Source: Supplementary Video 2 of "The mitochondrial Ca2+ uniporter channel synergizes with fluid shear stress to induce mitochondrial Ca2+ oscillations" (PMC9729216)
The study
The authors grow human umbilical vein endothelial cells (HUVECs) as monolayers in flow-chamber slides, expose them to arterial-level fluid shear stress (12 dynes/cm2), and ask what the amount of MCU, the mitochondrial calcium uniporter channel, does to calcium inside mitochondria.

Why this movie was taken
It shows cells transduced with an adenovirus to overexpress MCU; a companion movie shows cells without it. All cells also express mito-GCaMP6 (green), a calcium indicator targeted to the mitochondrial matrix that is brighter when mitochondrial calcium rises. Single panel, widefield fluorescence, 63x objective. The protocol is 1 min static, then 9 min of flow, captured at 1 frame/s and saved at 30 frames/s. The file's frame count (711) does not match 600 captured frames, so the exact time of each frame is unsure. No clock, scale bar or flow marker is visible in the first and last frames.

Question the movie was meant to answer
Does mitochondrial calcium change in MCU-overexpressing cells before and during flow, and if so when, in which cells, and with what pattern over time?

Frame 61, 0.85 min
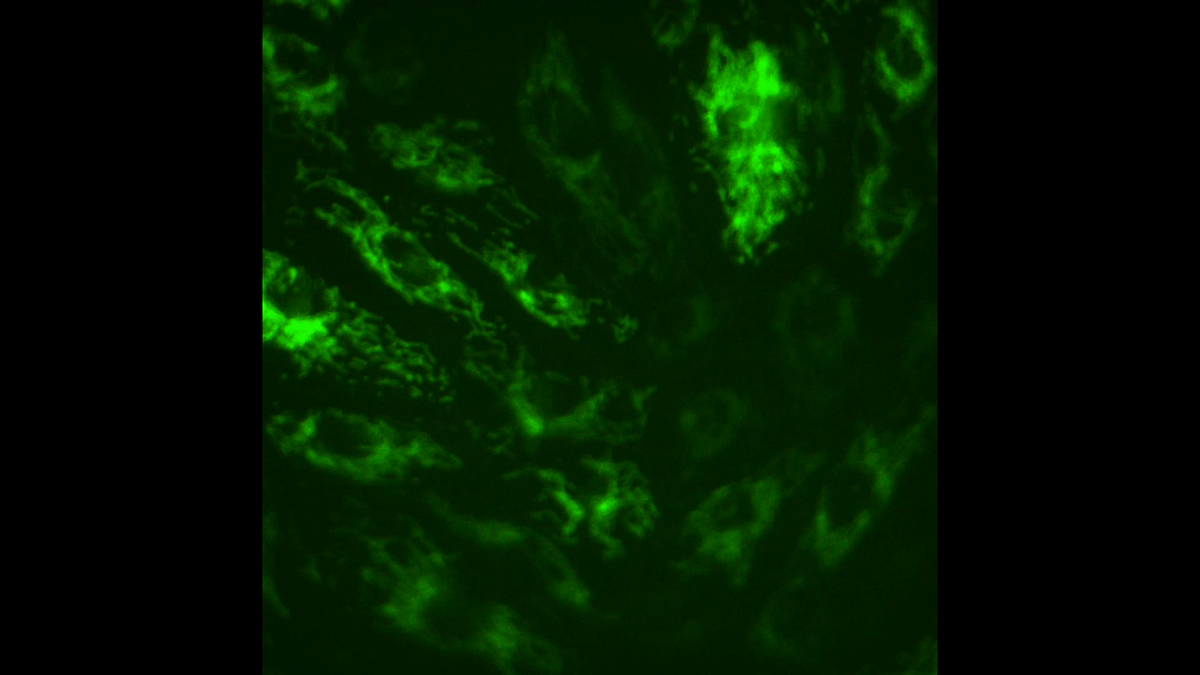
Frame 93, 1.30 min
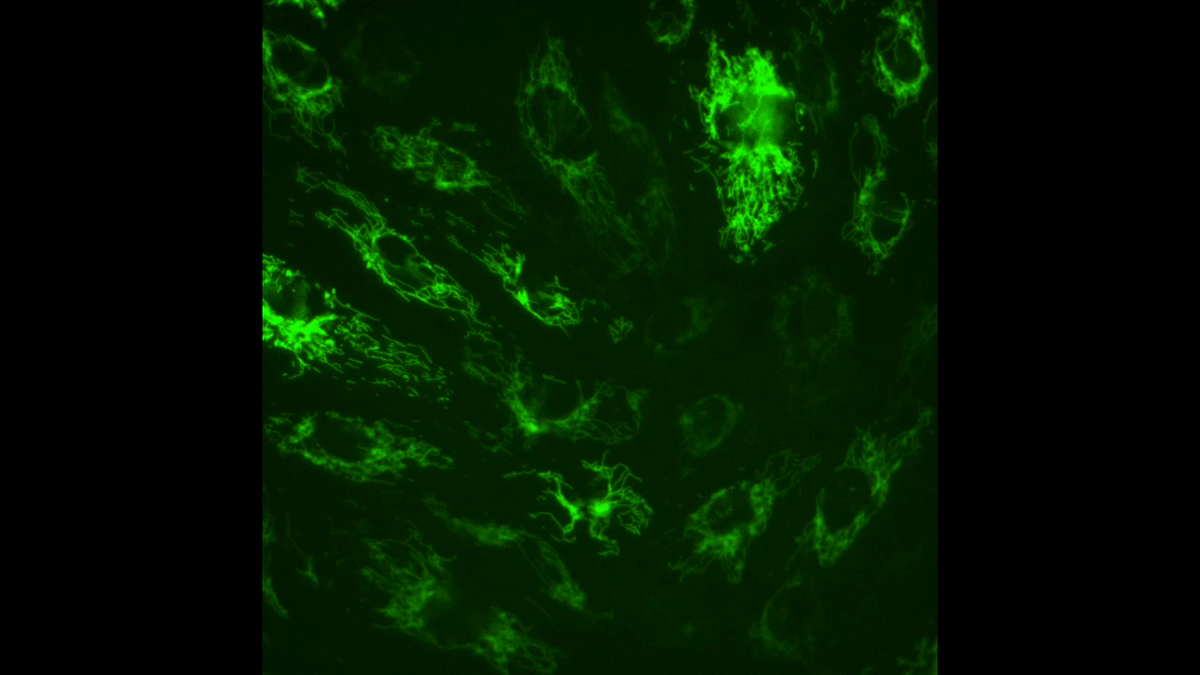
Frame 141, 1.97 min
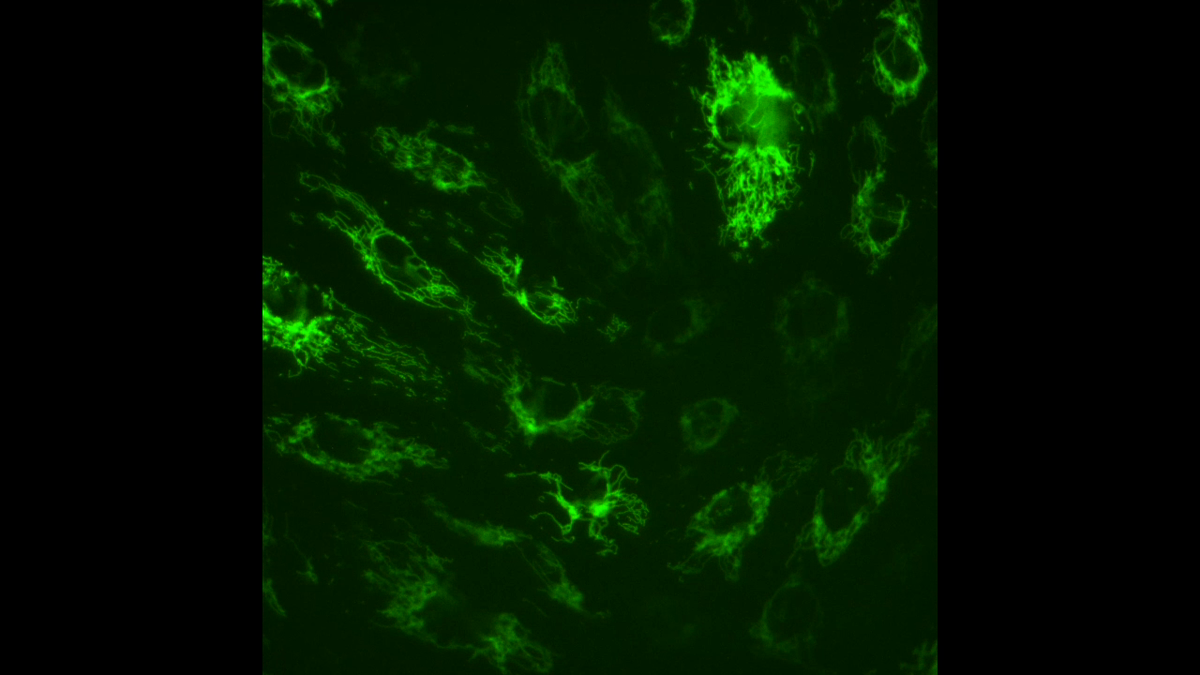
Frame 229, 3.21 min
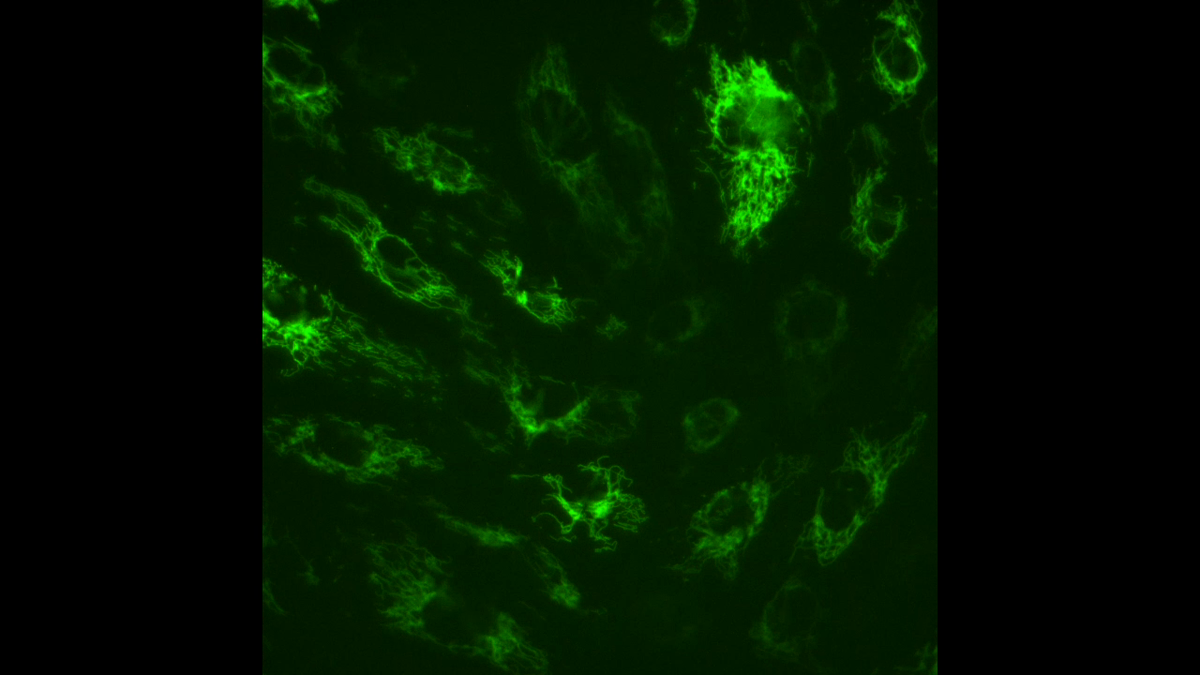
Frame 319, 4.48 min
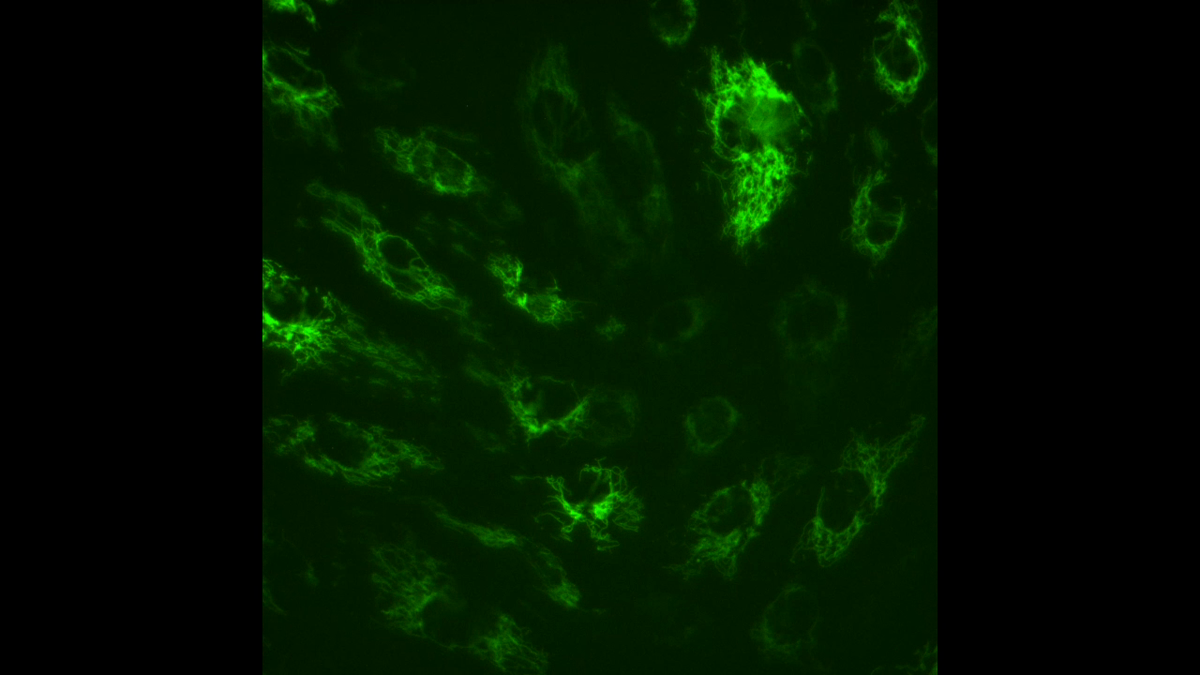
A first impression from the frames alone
The oval cell responds in two phases: an early damped response, a quiet gap of about two minutes, then a train that grows to the end. By the earlier notes, the oval cell exceeds the shared step and makes one smaller echo near 1.5 min. It then shows no clear pulses until about 3.97 min. Its later pulses gain about 20%, then 30 to 40%, with smaller ones of 20 to 35% between, and about 50% near 9.69 min. The contact sheets agree in part: its network is faint at 4.56 and 9.55 min and clearly brighter at 5.14 and 9.70 min. A simple adapting response to flow would shrink. Inference: something slow may build up in the cell under flow, such as ER refilling, store-operated entry, IP3 sensitivity, or loss of MICU gating or matrix buffering at high MCU. The train would then be a state the cell enters late, and the first response a separate event. A falling base could exaggerate relative gains if background is not subtracted.

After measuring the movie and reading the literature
A calcium train switches on late, then plateaus
In one blood-vessel cell with extra mitochondrial calcium channels, a large damped calcium response at flow onset is followed by about three nearly quiet minutes and then, within three or four pulses, by a steady rhythm that does not clearly keep growing; other cells in the same field start late too, but only some level off.

Two parts of the finding fail or stay untested. The oval cell's pulses do not measurably grow to the end: fifteen from frame 343 show no trend in absolute, bleach-corrected or relative amplitude (p 0.47, 0.64, 0.73), nor do seventeen counted from frame 283 (p 0.13). The cause of the delay cannot be tested, because only matrix calcium was imaged.

What is seen: when flow starts (frame 61) the oval's background-subtracted signal rises fourfold, above the 2.2-2.6-fold step of many neighbours, falls, and echoes once at frame 103. From frame 121 to 279 ripples are 4-5%, about eight times a quiet neighbour's scatter, but with no demonstrable rhythm (p 0.37). They looked local, yet the active area simply follows amplitude (rho 0.84). Gains then jump from 5 to 19, 22 and 51% by frame 343 and fluctuate around 39%. The two-patch partner has no comparable gap and is not phase-locked to the oval.

Late entry is shared: 7 of 10 pulsing regions reach half their late amplitude at frame 283 or later. A plateau is not: star, U-shaped, strand and, slightly, patch keep growing, 4 of 10, though the strand may not be independent of the star. The full sequence of damped response, gap and train is clear in 1 of 10 regions.

Drift, detector saturation and background do not explain the pulses, which are confined to cells. The untransduced sheared movie has the same step but no late train in 24 regions; three or more pulses occur in 1 of 24 there and 11 of 20 here.

I favour late, threshold-like entry into a calcium-release rhythm with cell-specific delay, for the oval at about 55%. Whether the first response is a separate event is open: regions with larger steps later pulsed more (rho 0.48, p 0.03), but the gap has no shown rhythm. Probe saturation is unlikely, since train peaks exceed the gap level.

The source paper already plots the behaviour. Fig 1E shows a step, little early activity and trains starting at different times; Fig 5C dips at 181-240 s. All five figures and the supplement were viewed; the text read does not analyse delay or amplitude. Nearest outside work has MCU-dependent matrix oscillations that run down (PMC4086884) and a two-phase cytosolic shear response (PMC7948745). What is left as new is a per-cell latency measurement in one movie: modest.

One file frame is probably one second, giving a rhythm near 25 s.

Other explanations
1. Progressive growth to the end (first reader). In the oval: not supported, no trend in any correction. For: last pulse is the largest relative one; slope from f283 is positive but not significant; star, U, strand and (weakly) patch do grow. About 10% for the oval; plausible for the star.

2. The early response is a separate event from the train. For: low-amplitude interval with no demonstrated rhythm (p 0.37); echo broader than train pulses (19 against 8-10 frames). Against: across 20 regions, flow-step size correlates with later pulse count (rho 0.48, p 0.03; 0.69, p 0.002 if two hump-bearing regions are dropped post hoc); patch shows no comparable gap. The correlation does not prove one mechanism. About 25%.

3. Local activity becomes network-wide. For: active blocks 12-29% at gap ripples, 85-100% in train pulses. Against: this fraction simply follows amplitude (rho 0.84), gap activity is only slightly above the neighbour's noise, and the early echo was already network-wide (97%). About 10%.

4. Indicator saturation hides pulses in the gap. For: the paper concedes the onset signal may saturate. Against: gap level ~35 units, yet the cell reached 53.5 earlier and 42.8 later. About 5%.

5. Focus, bleaching or background artefact. Against: pulses are cell-confined and late trains are absent from the control. Under 3% for the pulses. The shared step may be partly optical, since it coincides with blur at f61 and appears in every cell.

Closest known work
Nearest: PMC9729216 (the source, opened). Same cells, pulses and late-starting trains in Fig 1E, with a population dip in Fig 5C. Left as new: only the measured latency and amplitude trend per cell, in one movie.

PMC4086884 (opened): leukotriene-evoked oscillations propagate into the matrix through MCU; their amplitude and number fall with time. No late switch-on in the passages read.

PMC4385995 (opened): sheared lymphatic endothelium, cytosolic peak within minutes; a second shear response is smaller and recovers with rest, read as ER refilling. No mitochondrial train.

PMC7948745 (opened): HUVEC at 12 dyne/cm2, Piezo1 rise then TRPV4-dependent sustained phase. Two phases, cytosolic, no pulse train.

PMC6864103 (opened): ER-mitochondria microdomain model with refilling-driven oscillations. No delayed onset in the passages read.

PMC5765001, PMC10641176, PMC12341962: search abstracts only, not opened.

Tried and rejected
- Growth to the end in the oval: no significant trend.
- Plateau as a general rule: rejected, 4 of 10 pulsing regions grow.
- Train rhythm running through the oval's gap: not shown, p 0.37 against AR(1) noise. My earlier remark that ripple spacing resembled the train is withdrawn.
- Local-to-global switch: confounded with amplitude, rho 0.84.
- Oval-patch coupling: p 0.52; interval correlation -0.16.
- Late star-patch synchrony (PLV 0.92, six pulses): post hoc, not claimed.
- Saturation or focus as cause of the gap: not supported.
- First control run failed for memory; rerun in a check.
- Matching Fig 1E traces to regions: not achieved.
- Not possible: recording beyond the movie, cytosolic or ER calcium, blocker of store-operated entry, second MCU movie.
- Searches in checks found no paper on this late switch in sheared endothelium; they read titles and abstracts only.

